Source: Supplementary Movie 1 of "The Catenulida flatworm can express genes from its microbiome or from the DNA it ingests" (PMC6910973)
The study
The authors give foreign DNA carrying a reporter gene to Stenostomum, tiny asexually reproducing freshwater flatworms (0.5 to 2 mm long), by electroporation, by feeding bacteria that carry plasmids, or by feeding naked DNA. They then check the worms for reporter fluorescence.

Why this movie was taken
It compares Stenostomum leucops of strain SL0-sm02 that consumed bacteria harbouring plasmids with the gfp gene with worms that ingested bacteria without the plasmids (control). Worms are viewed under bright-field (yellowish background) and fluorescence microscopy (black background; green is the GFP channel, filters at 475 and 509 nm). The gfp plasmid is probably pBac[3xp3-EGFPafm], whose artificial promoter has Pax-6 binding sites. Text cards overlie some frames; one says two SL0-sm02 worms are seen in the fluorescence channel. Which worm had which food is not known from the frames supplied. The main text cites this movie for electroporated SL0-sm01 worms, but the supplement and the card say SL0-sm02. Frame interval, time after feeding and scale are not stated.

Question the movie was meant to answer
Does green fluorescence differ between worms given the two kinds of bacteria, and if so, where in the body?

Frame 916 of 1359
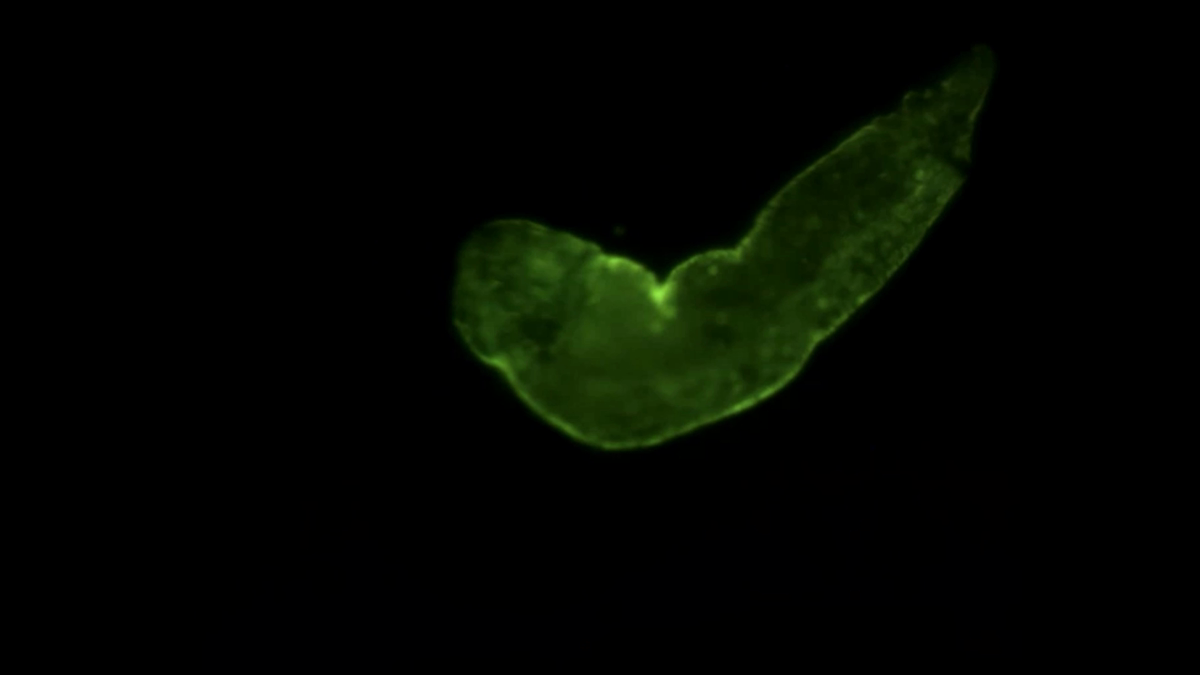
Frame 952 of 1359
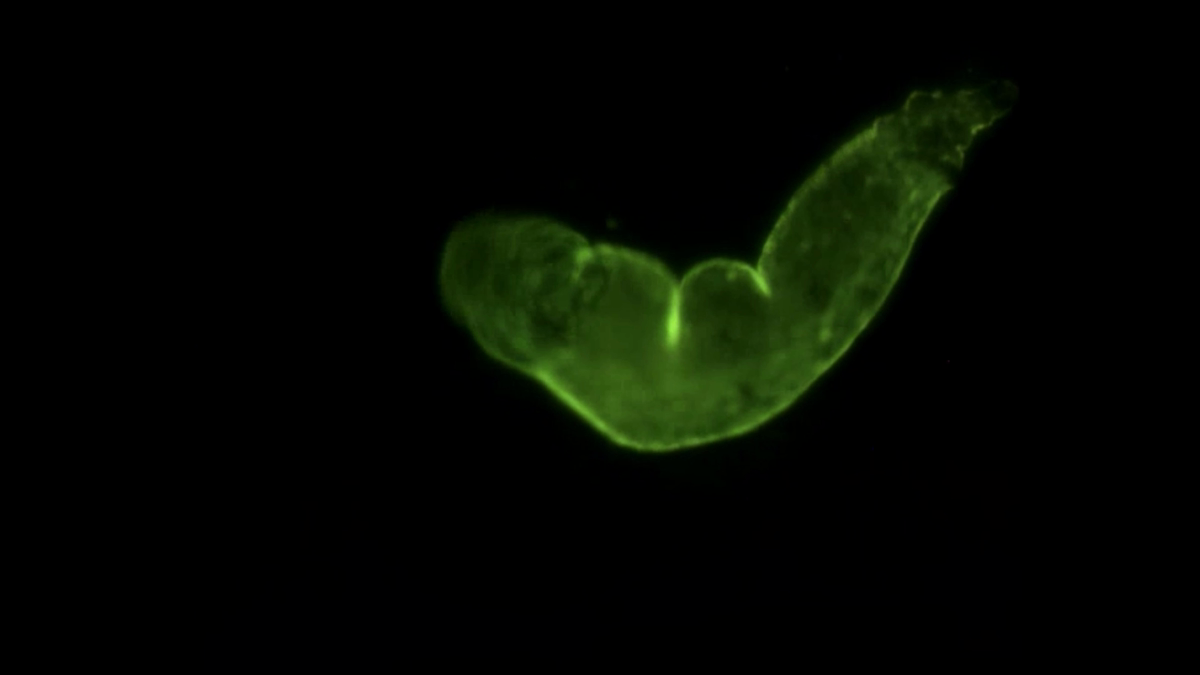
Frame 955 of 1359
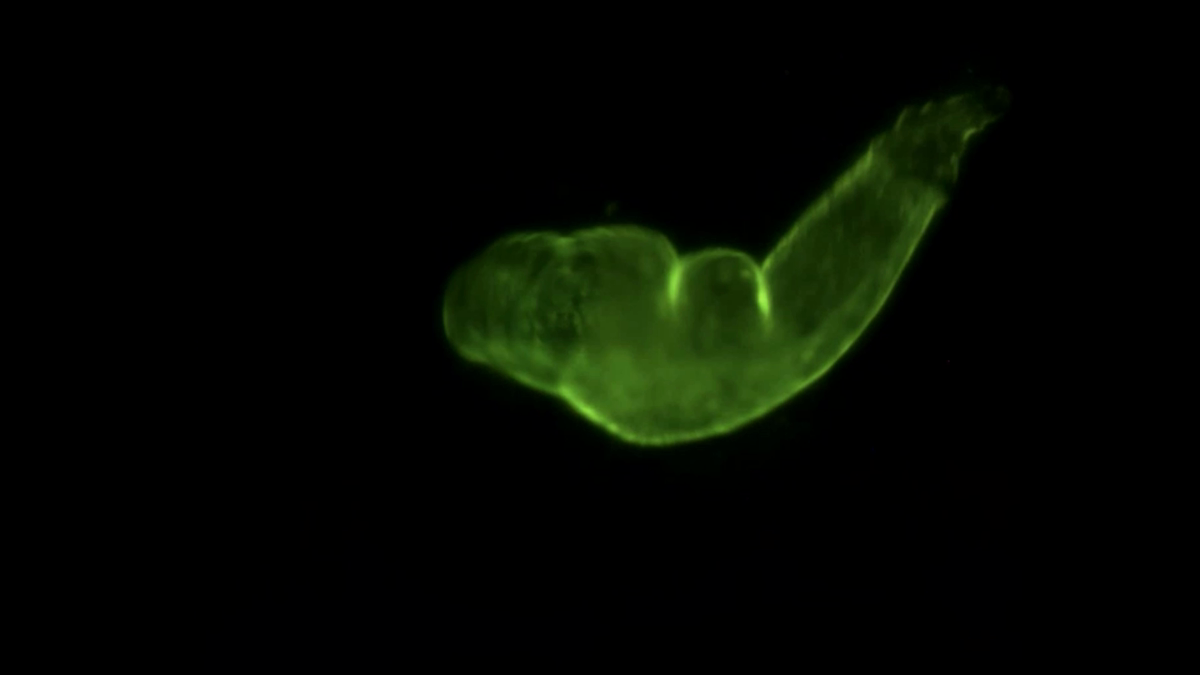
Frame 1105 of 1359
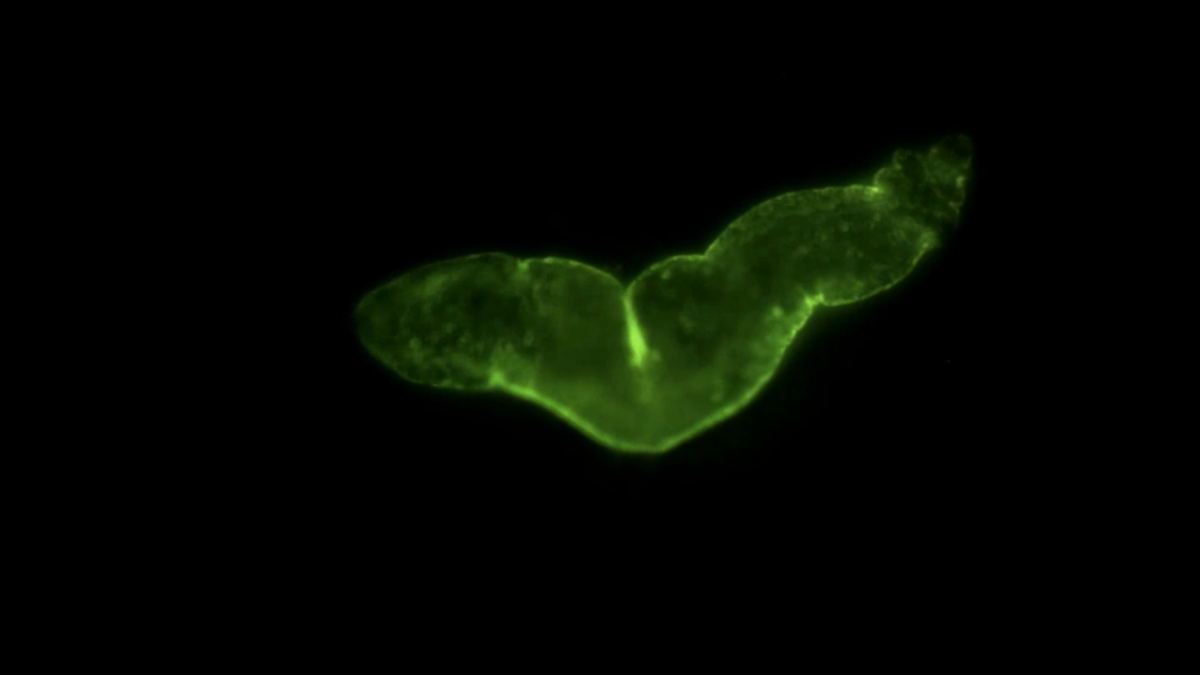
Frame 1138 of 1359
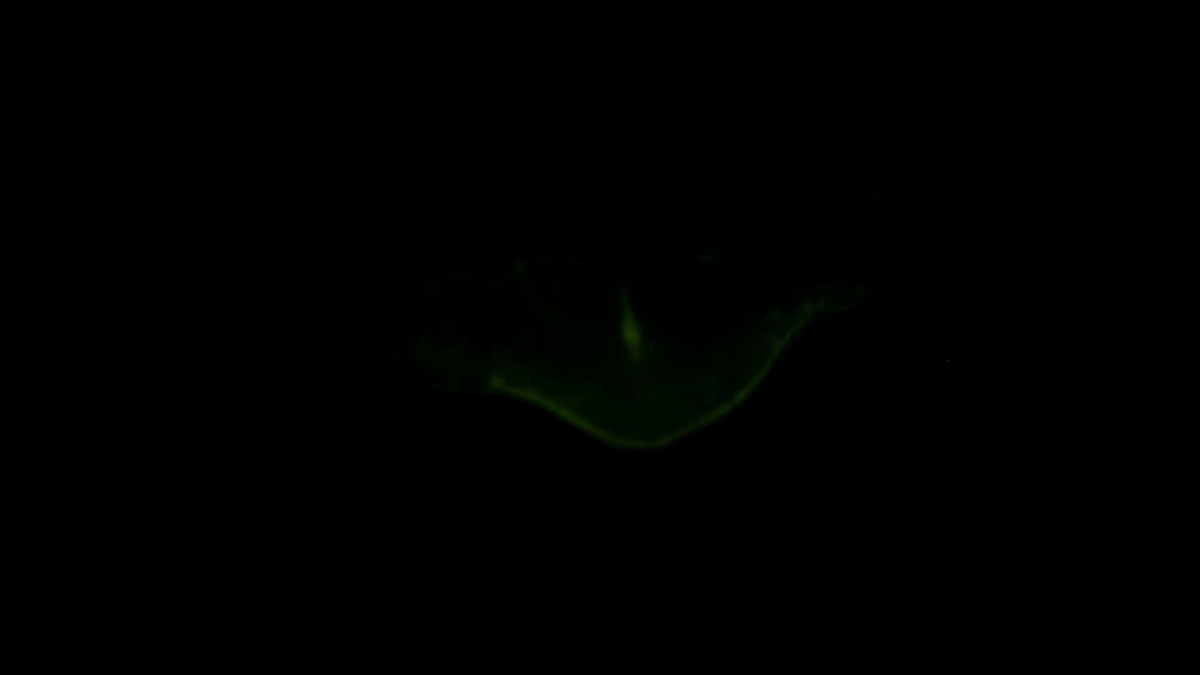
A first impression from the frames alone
The signal is broad, with no brain-shaped focus, despite a probable Pax-6-responsive promoter. In the brighter frames the head shows a coarse patchwork and the trunk emits widely, with no paired brain, cord or sensory-pit pattern. The probable 3xP3 promoter drives mostly eye and nervous expression in insects. A whole-body pattern could mean leaky expression, GFP taken up or spread from gut or bacteria, a different plasmid, or autofluorescence. Out-of-focus light could also hide a weak neural pattern.

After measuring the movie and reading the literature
Glow fills the whole worm, as reported
The one glowing worm filmed after eating gene-carrying bacteria shines over its whole body, a spread-out pattern the paper itself describes, and the film is too blurred to say whether its head also has the reported pair of brighter spots.

The absence of a neural or sensory-pit pattern, which gives this finding its interest, could not be shown. I looked for left and right bright spots at the same head level in 88 distinct frames and added artificial pairs as a check. Pairs twice as bright as their surroundings stood out in 31 of 53 late frames and in 0 of 35 early ones. The natural pairs found, 1.1 to 1.45 times the local median, lie mostly near mid-head, where pits sit in a related Stenostomum. They may be patches or faint pits. An earlier six-frame test was more favourable and I no longer rely on it.

The broad glow is real, in one worm. Head brightness is 0.57 to 1.04 times that of the trunk in 88 of 88 frames, and nothing is saturated. Rim and body folds are brightest, as expected of a thick worm viewed without optical sections (inference). The head holds an irregular patchwork.

The promoter carries Pax-6 binding sites. In S. brevipharyngium, pax4/6 genes are active in pits, brain and pharynx, so a purely sensory pattern was one reasonable expectation. The source paper, however, already reports otherwise: GFP spread over the whole body, with more in the ciliated pits, and diffuse and pit worms counted separately in Figure 5. For bacteria-fed worms I read about 15% diffuse and 80% pit. The filmed worm either belongs to the minority or has pits that this blurred movie cannot resolve. Methods list only one gfp plasmid, with 3xP3, so another plasmid is not needed.

The cause is untested here. The authors' evidence favours expression in worm cells: carrier bacteria do not glow, naked DNA suffices, dispersed cells are green. Against a firm conclusion, the colour is almost the same in head and trunk, the emitter's gut is far fuller than the single control's, several figures show gut-weighted signal with dark heads, and black is clipped so the control's background cannot be measured. Leaky expression, uptake and autofluorescence all remain possible.

The finding is therefore ordinary: a pattern already in the paper, with an unproven absence added. What is left is a caution. This movie does not clearly display the pit signal that the authors use as one argument for host transcription. Optical sections with a neural marker, gfp RNA staining, a promoterless plasmid and emission spectra from both worms would decide the cause.

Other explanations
1. Autofluorescence of skin or food, about 30%. For: near-uniform yellow-green colour, bright rim and folds, and the emitter's gut is much fuller and darker than the control's. Against: the single control is near black (box below the emitter, mean green 0.02-0.04) and Methods state very low background. Black is clipped, so the true ratio is unmeasurable; the control's place during fluorescence is inferred from bright field.
2. GFP or glowing material from gut or bacteria, taken up and spread, about 20%. For: feeding route, gut-weighted figures. Against: Fig. 4D bacteria do not glow; the head emits.
3. A different plasmid with a ubiquitous promoter, about 5%. Methods list one gfp plasmid under 3xP3; the other reporter is mCherry.
Co-existing, not exclusive: a pit or neural signal hidden by blur, about 50%. For: low power (31 of 53 and 0 of 35 at 2x) and natural pairs near mid-head; Fig. 5A pits only slightly brighter than the body by eye. Against: no stable, clearly bounded pair by eye.
Display saturation: under 5% (maximum 239).

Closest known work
Nearest: PMC6910973 (source, opened): same plasmid and whole-body signal, plus pits. Left as new: nothing beyond the remark that this movie does not clearly show the pits.
PMC10664644 (opened by passages): in S. brevipharyngium pax4/6A RNA is in the sensory pits, and pax4/6A and B are in pharynx and brain; it cites the source for GFP in pits. Differs: endogenous RNA, another species.
PMC13563047 (opened, no match to my terms; abstract): plasmid reporter in planarians, low and transient; other species and reporter.
PMC11785736 (opened, no match).
PMC9816379, PMC4501736 (not opened, abstracts): 3xP3 in insect eyes and, in the first, glia.

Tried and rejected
Blob contrast in the head: rejected, because 1.5x injected spots gave no more than natural patches in some frames. First paired test: its claim that 2x pairs are excluded in four frames was withdrawn after the 88-frame run recovered 2x pairs in 31 of 53 and 0 of 35 frames. Colour ratio: nearly uniform, but RGB with unknown display curve cannot separate EGFP from autofluorescence. Control ratio: not measurable, black is clipped. A biological rise in frames 817-952: not separable from the abrupt display or exposure step at 913-919.

